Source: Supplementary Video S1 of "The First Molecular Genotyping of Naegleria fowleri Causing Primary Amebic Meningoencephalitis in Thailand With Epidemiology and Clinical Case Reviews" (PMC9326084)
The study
The authors review the reported Thai cases of infection with the free-living amoeba Naegleria fowleri, describe a new patient (case No. 17, a 40-year-old woman), and genotype four clinical isolates using mitochondrial and nuclear ribosomal sequences.

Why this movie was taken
It is part of the clinical work-up of case No. 17. Cerebrospinal fluid (CSF) from a lumbar puncture, done two days after admission while she was on ceftriaxone and doxycycline, was examined directly under a light microscope. Single panel, with no fluorescent marker; no stain is mentioned for this direct examination. A caption printed at the bottom says this is direct CSF examination and names N. fowleri trophozoites (the feeding amoeba stage). The paper gives their diameter as about 10-20 µm. It does not say what the other round or rod-shaped objects in the field are. Magnification, frame interval and playback speed are not stated; no scale bar or clock is visible in the frames seen.

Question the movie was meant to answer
What do the amoebae in the patient's CSF look like, and how do their shape and position change over time, if at all?

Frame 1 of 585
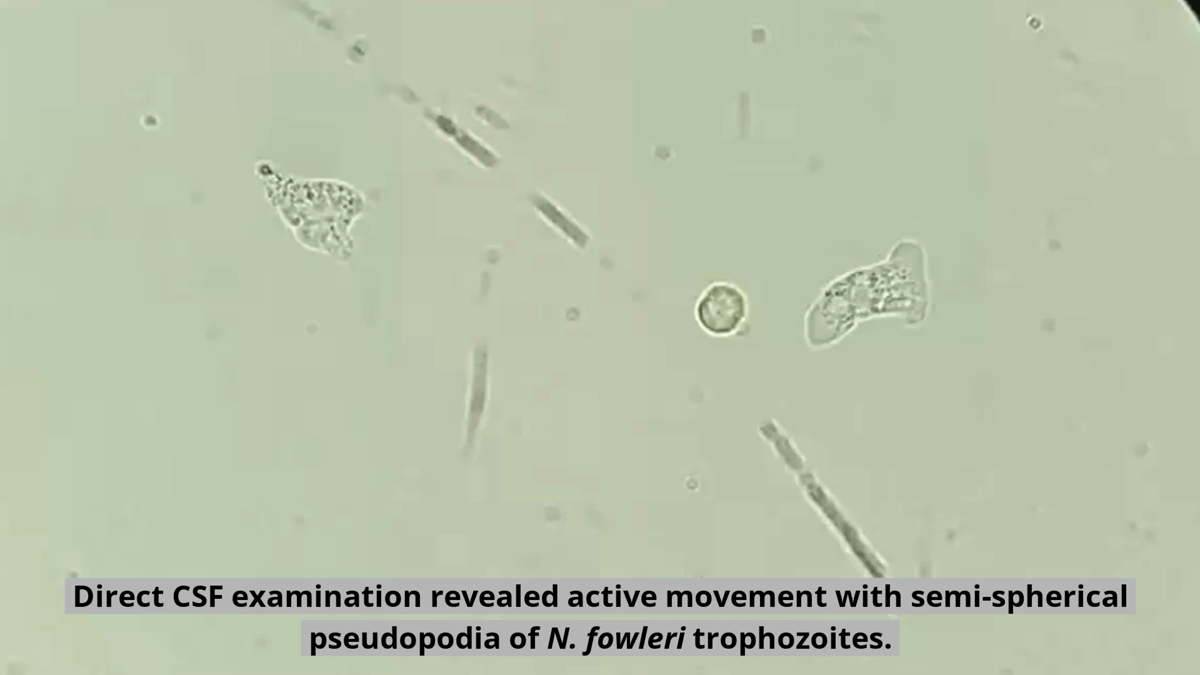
Two *Naegleria fowleri* trophozoites, the feeding stage that invades the brain in primary amebic meningoencephalitis, lie in the patient's spinal fluid. From work on the relative *N. gruberi*, Naegleria crawls on flat surfaces with two kinds of protrusion: actin-filled pseudopods and membrane blebs, which erupt as the membrane lifts off its actin cortex (PMC12687775). Its actin networks contract with myosin 2, although myosin's exact part in crawling is not yet established (PMC12139777). Shape is therefore a readout of motor activity, and the movie asks whether these cells, taken while the patient was on ceftriaxone and doxycycline, still reshape and travel.

Both cells are spread and irregular rather than rounded up, which suggests a working cytoskeleton, although one frame cannot show movement. The amoeba beside the small round cell has smooth, clear lobes at opposite ends of a granular body, so cortex free of organelles is set apart from granular endoplasm. Either lobe could be the front. Pale rounded areas inside it may be vacuoles or the nucleus; without stain I can't tell which. The other amoeba tapers to a point with a dark knob, possibly a trailing tail or adhering material, with its broader side opposite.

The round cell, smaller than the amoebae, is probably a host blood cell, but a rounded amoeba isn't excluded. The rods remain unidentified; as non-amoeboid objects, they may serve as position references.

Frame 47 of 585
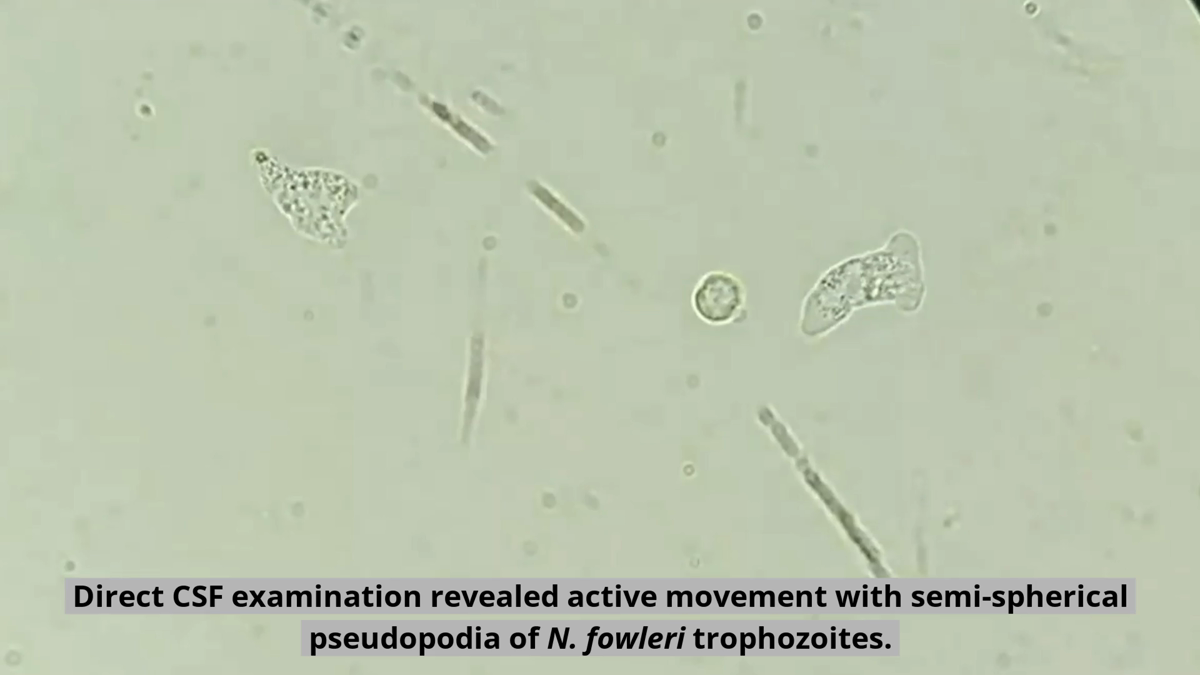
Neither trophozoite crawls a measurable distance over this interval. Both shift with the round cell and the rods by nearly the same amount, so the whole preparation or the stage moved and the amoebae were carried along. The amoeba next to the round cell keeps clear lobes at both ends. Their outlines differ only slightly from before, with the lobe nearer the round cell looking a little more tapered, a change too small to call a new pseudopod or to reveal which end leads. The other amoeba keeps its narrow, knobbed end and notched broad side.

Persistent granule-free lobes suggest that the cortex is still holding organelles back, probably through an actin network, while no net flow pushes the cell forward. Naegleria is known to advance in bursts, so this may be a pause or simply too short a span. With an unknown frame interval, it says nothing about drug damage; the caption's "active movement" is not yet demonstrated.

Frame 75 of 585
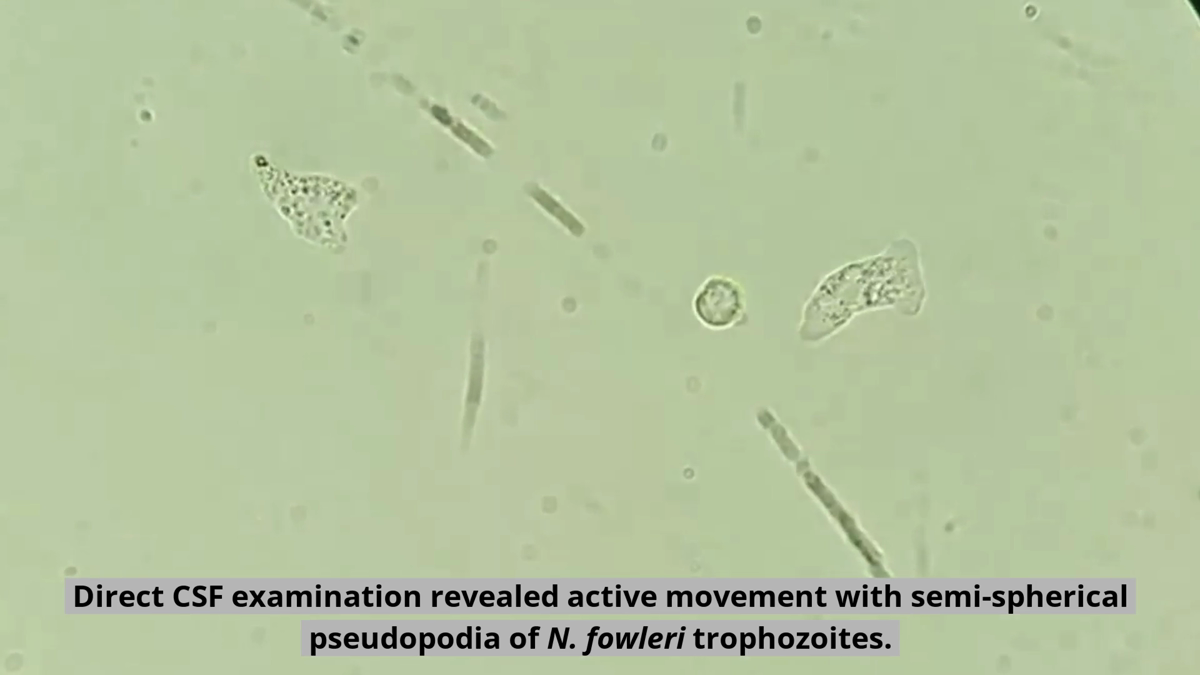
The trophozoite beside the round cell draws in one end without travelling. Its far clear lobe, the one away from the round cell, becomes shorter and lower by about a twentieth of the cell's length, more than the small residual shift it shares with the round cell. Granules behind the lobe keep their place, so the clear cap narrows because its edge retreats and not because endoplasm flows into it. A slow withdrawal of this kind would fit an old pseudopod losing fluid cytoplasm or its hold on the glass, probably under tension in its actin cortex. The lobe's edge also loses contrast, so focus may exaggerate the change.

The opposite lobe, nearer the round cell, looks more pointed, but its tip gains no more than the shared shift would give, so no front is established.

The other trophozoite keeps its granular body, knobbed taper and indented broad side, with no new lobe. The knob's persistence suits a trailing tail or attached material equally well. Sustained locomotion is still not shown.

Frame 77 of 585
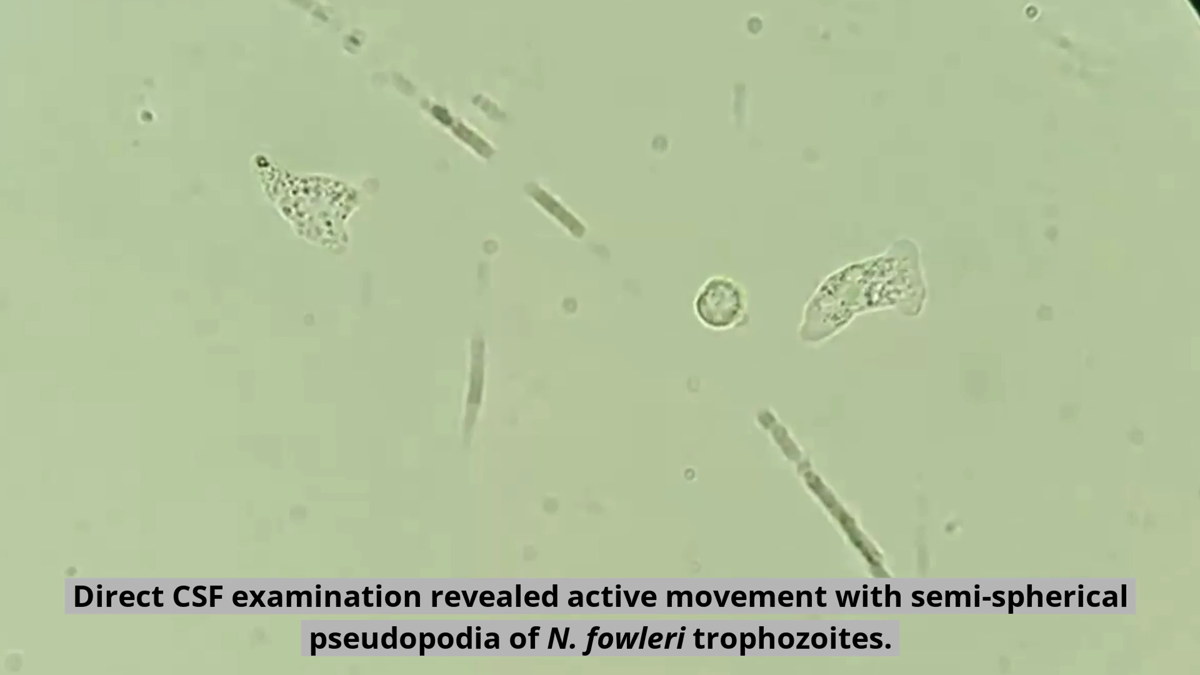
Neither trophozoite visibly reshapes or travels over these two frames. The amoeba beside the round cell keeps its bent body and both lobes, and the other keeps its knobbed taper and indented broad side. Both hold their places relative to the round cell and rods. That is expected over so short a step and doesn't separate a pause from slow crawling.

Granule-free caps are still distinct at both ends of the first amoeba, so its cortex probably continues to exclude organelles. The caps' apparent clarity varies with image sharpness even while the outline stays fixed, so clarity alone is a poor guide to flow of endoplasm. The pale area in its mid-body looks better defined but not measurably larger, so there is no evidence of a contractile vacuole filling or emptying.

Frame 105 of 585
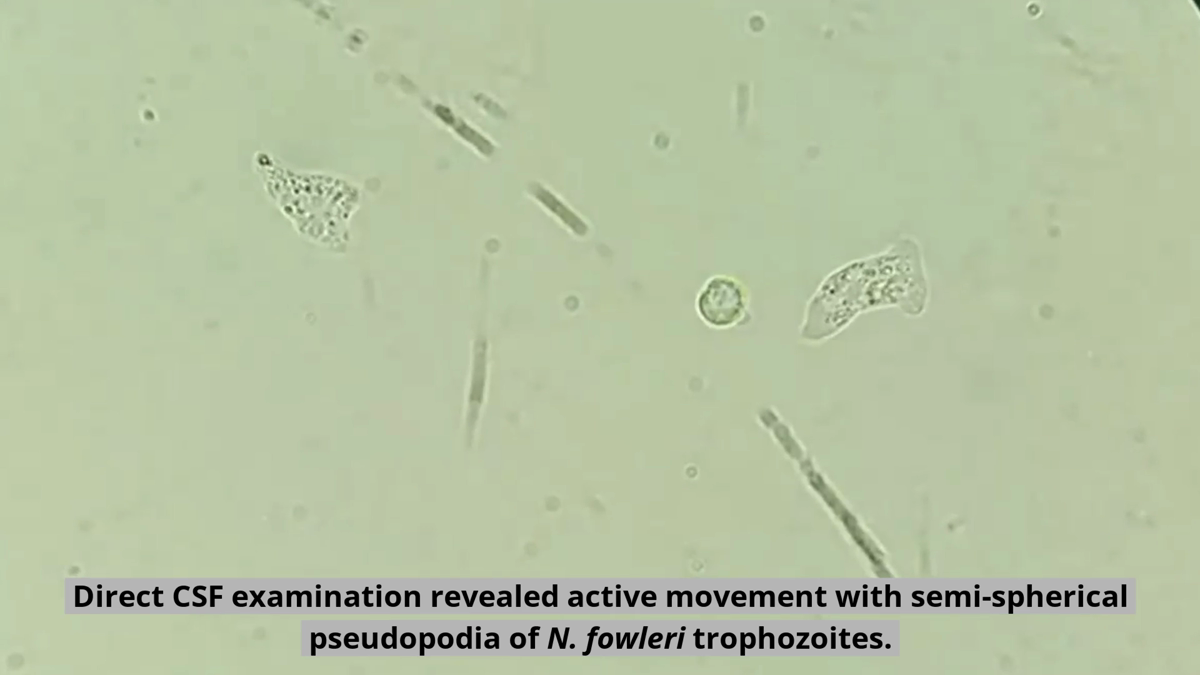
Both trophozoites stay put, holding their overall form and their spacing from the round cell and rods apart from a slight drift of the whole preparation. The amoeba beside the round cell keeps its bent body and a clear, granule-free cap at each end. Its far lobe looks a little more angular, but the outline and focus vary by about as much between neighbouring moments, so I don't count this as a new pseudopod. The pale mid-body area is less distinct among small vesicle-like spots. With sharpness changing too, that is not evidence of a contractile vacuole emptying.

Keeping an elongated, lobed shape without crawling probably means cortical actin and adhesion to the glass are resisting the cell's tendency to round up. A pause, slow crawling or impaired motility all remain possible. Neither amoeba visibly swells or bursts. The round cell forms no lobe, which mildly favours a host cell but doesn't exclude a rounded amoeba.

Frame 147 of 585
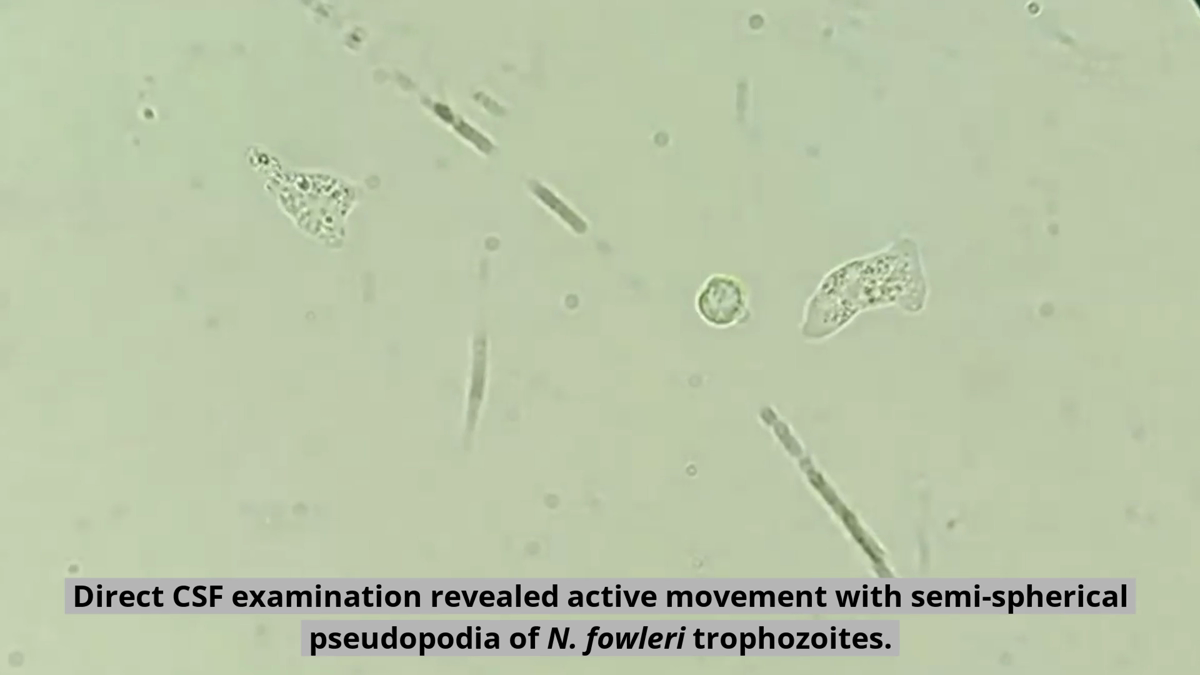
The trophozoite farther from the round cell now starts to protrude at its narrow end, mostly late in the interval. A small blunt lobe grows out past the dark knob, while the knob itself keeps its place relative to the rods. The knob is therefore not the moving tip: cytoplasm is pushing beyond it, which favours a particle or a fixed attachment over a bulging tail. Granules within the body shift toward the neck and some enter the lobe, and the body slims slightly, so contents are probably being pressed forward by contraction or drawn in as new actin assembles at the tip. The advance is small, a few hundredths of the cell's length, and the broad opposite side has barely begun to draw in, so this is early protrusion rather than crawling.

The other trophozoite stays in place with its capped ends. Its far clear lobe is now narrower and more angular, and a paler patch toward its near lobe could be a vacuole or a focus effect.

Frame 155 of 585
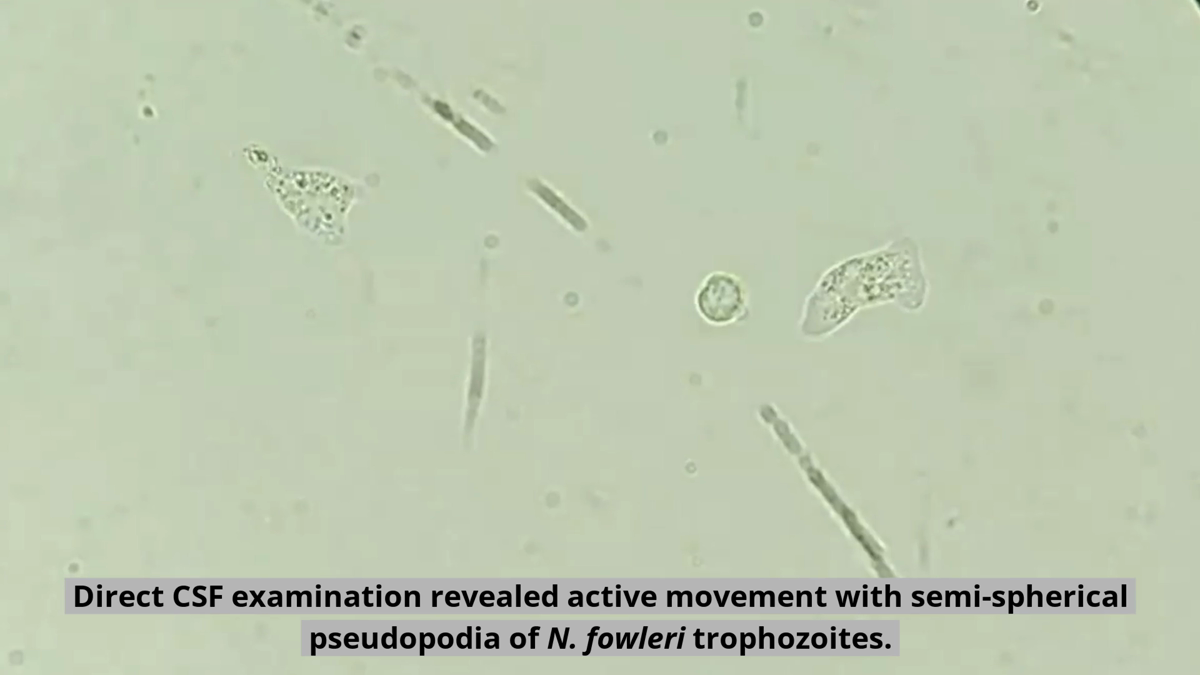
The trophozoite farther from the round cell keeps extending its narrow end. The terminal lobe reaches slightly farther beyond the fixed dark knob, and by the last frame a very faint, clear crescent is just discernible ahead of the granular tip. That crescent may be membrane lifting away in front of the organelles, the way a bleb starts, although it is at the limit of visibility. The earlier lengthening wasn't momentary flicker, since nothing has been withdrawn.

The neck stays thin, and the granular body neither empties into the lobe nor follows it. Only fluid and a few granules have probably passed so far, so the cell is testing this direction without yet moving its mass.

The other trophozoite keeps its bent form and clear caps in place. Crawling remains undemonstrated in either cell.

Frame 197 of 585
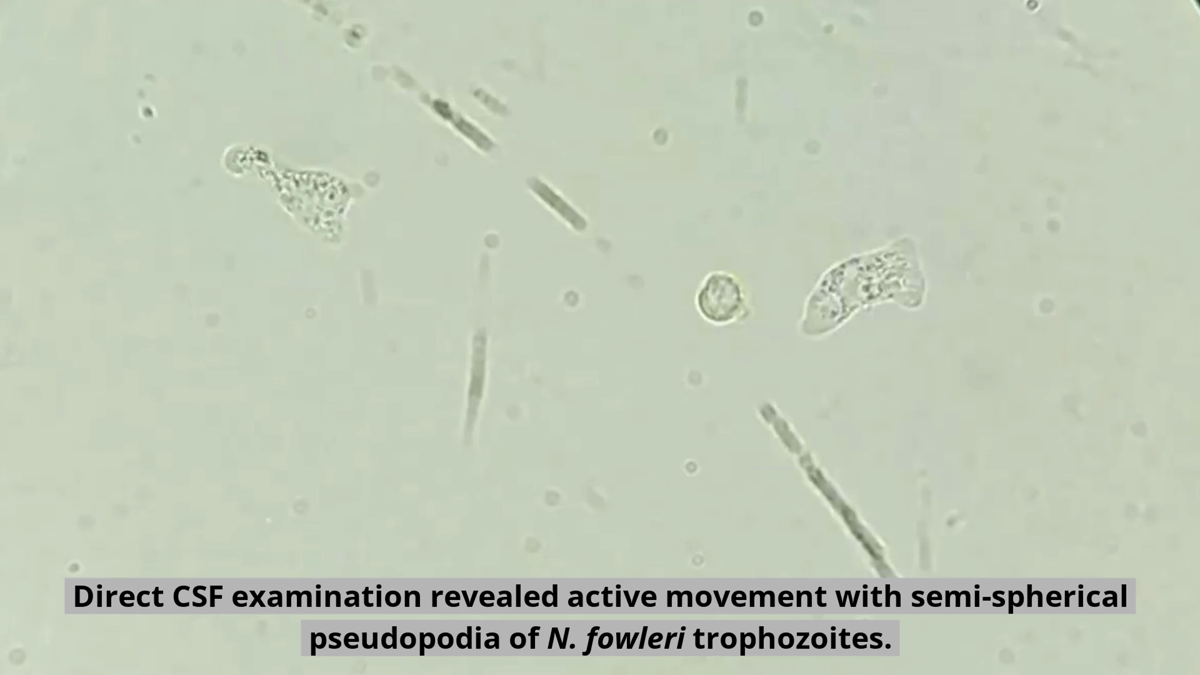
The trophozoite farther from the round cell pushes its narrow end outward in a sudden step. Within a few frames a pale, granule-free crescent appears ahead of the tip, about an eighth of the cell's length beyond it. Its edge then holds for a while before growing into a smooth, semi-spherical lobe. A membrane that appears well ahead of the granules and fills later is probably a bleb, pushed by internal pressure where the membrane parts from its actin cortex; Naegleria is known to use blebs as well as actin-filled pseudopods (PMC12687775). Actin assembly may extend the lobe afterwards. Granules enter it behind the clear front.

The dark knob now sits at the lobe's base only because the lobe has grown past it; the knob itself has not moved. The granular body and its opposite edge barely move, so the cell extends without yet crawling.

The other trophozoite keeps its shape and position; a rounded pale area in its near lobe may be a vacuole, with no clear filling or emptying.

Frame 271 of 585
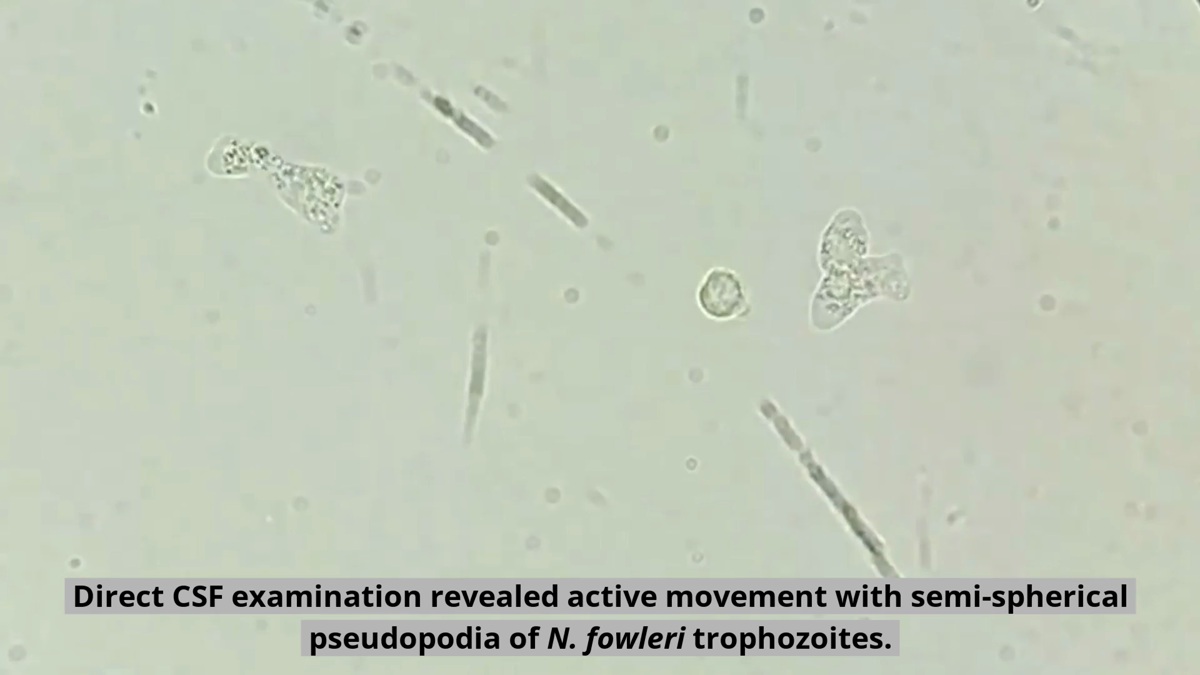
The trophozoite beside the round cell breaks its long stillness by sending out a new pseudopod from its convex flank, not from either capped end. About a third of the way through the interval, a few granules push out at the flank and a very pale bulge appears around them, probably a bleb. It grows rapidly into a broad, rounded lobe that extends by almost a third of the cell's length, and granules and a pale, vacuole-like area soon fill it behind a thin clear rim, so endoplasm is flowing in. At the same time both older ends draw back: the far arm loses its clear lobe and shortens, and the lobe nearest the round cell begins to retreat. Their contents are probably being redirected into the flank. A local weakening of the actin cortex under internal pressure would explain the sudden start, though actin assembly may contribute. The earlier stillness was therefore a pause, not lost motility.

The other trophozoite advances its lobe further, with granules now inside it. Its opposite edge draws away from fixed debris, so the body is beginning to follow despite the thin neck: the first evidence of crawling, short of a full cell length.

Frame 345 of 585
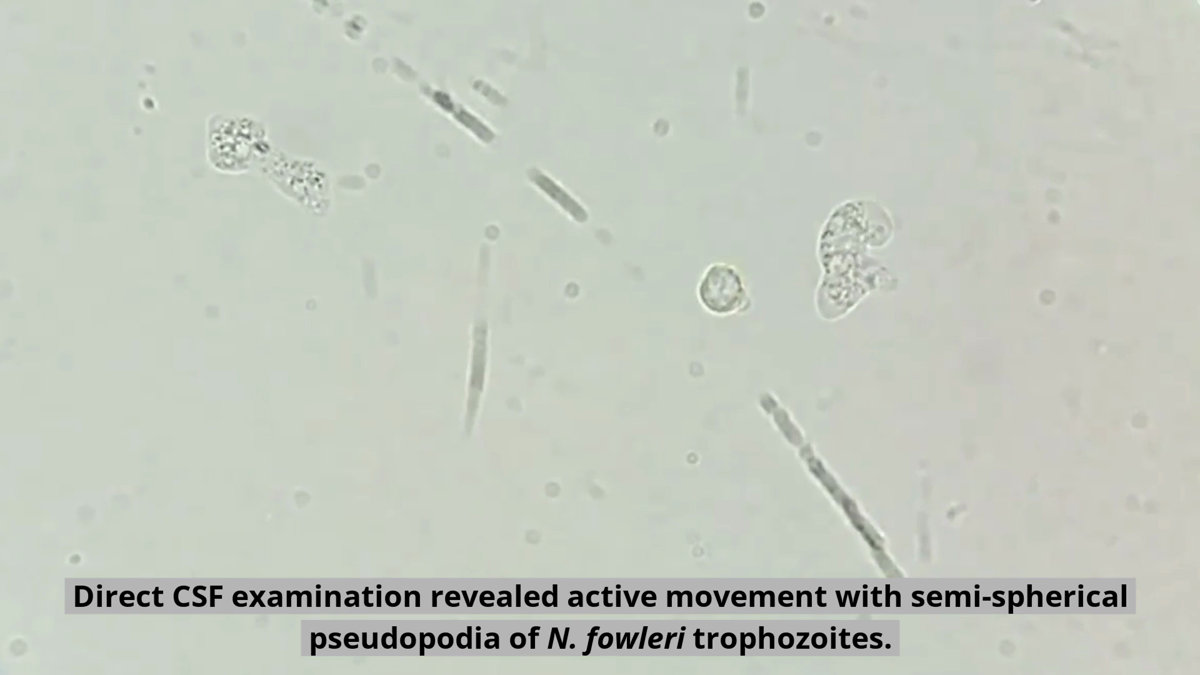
Both trophozoites now move their cytoplasm into newly formed lobes while older parts shrink. In the amoeba farther from the round cell, the lobe swells into a broad, granule-packed mass, mostly in the first half of the interval, as the body behind the neck slims and its rear edge draws back from fixed debris. Endoplasm is therefore passing through the narrow neck, probably pushed by actomyosin contraction at the rear. The lobe widens more to the side than it advances, so weight is transferred with little gain at the front. The dark knob stays beside the neck, fixed relative to the rods, so it may be adhering material that cytoplasm flows past.

In the other amoeba, the flank pseudopod becomes the main growing end. It buds a smooth, clear hemisphere that curls over the far arm, and granules later move in behind its rim. The far arm shortens to a knobbed stub, like a retracting tail. This is steering by successive pseudopods, with only small net displacement so far.

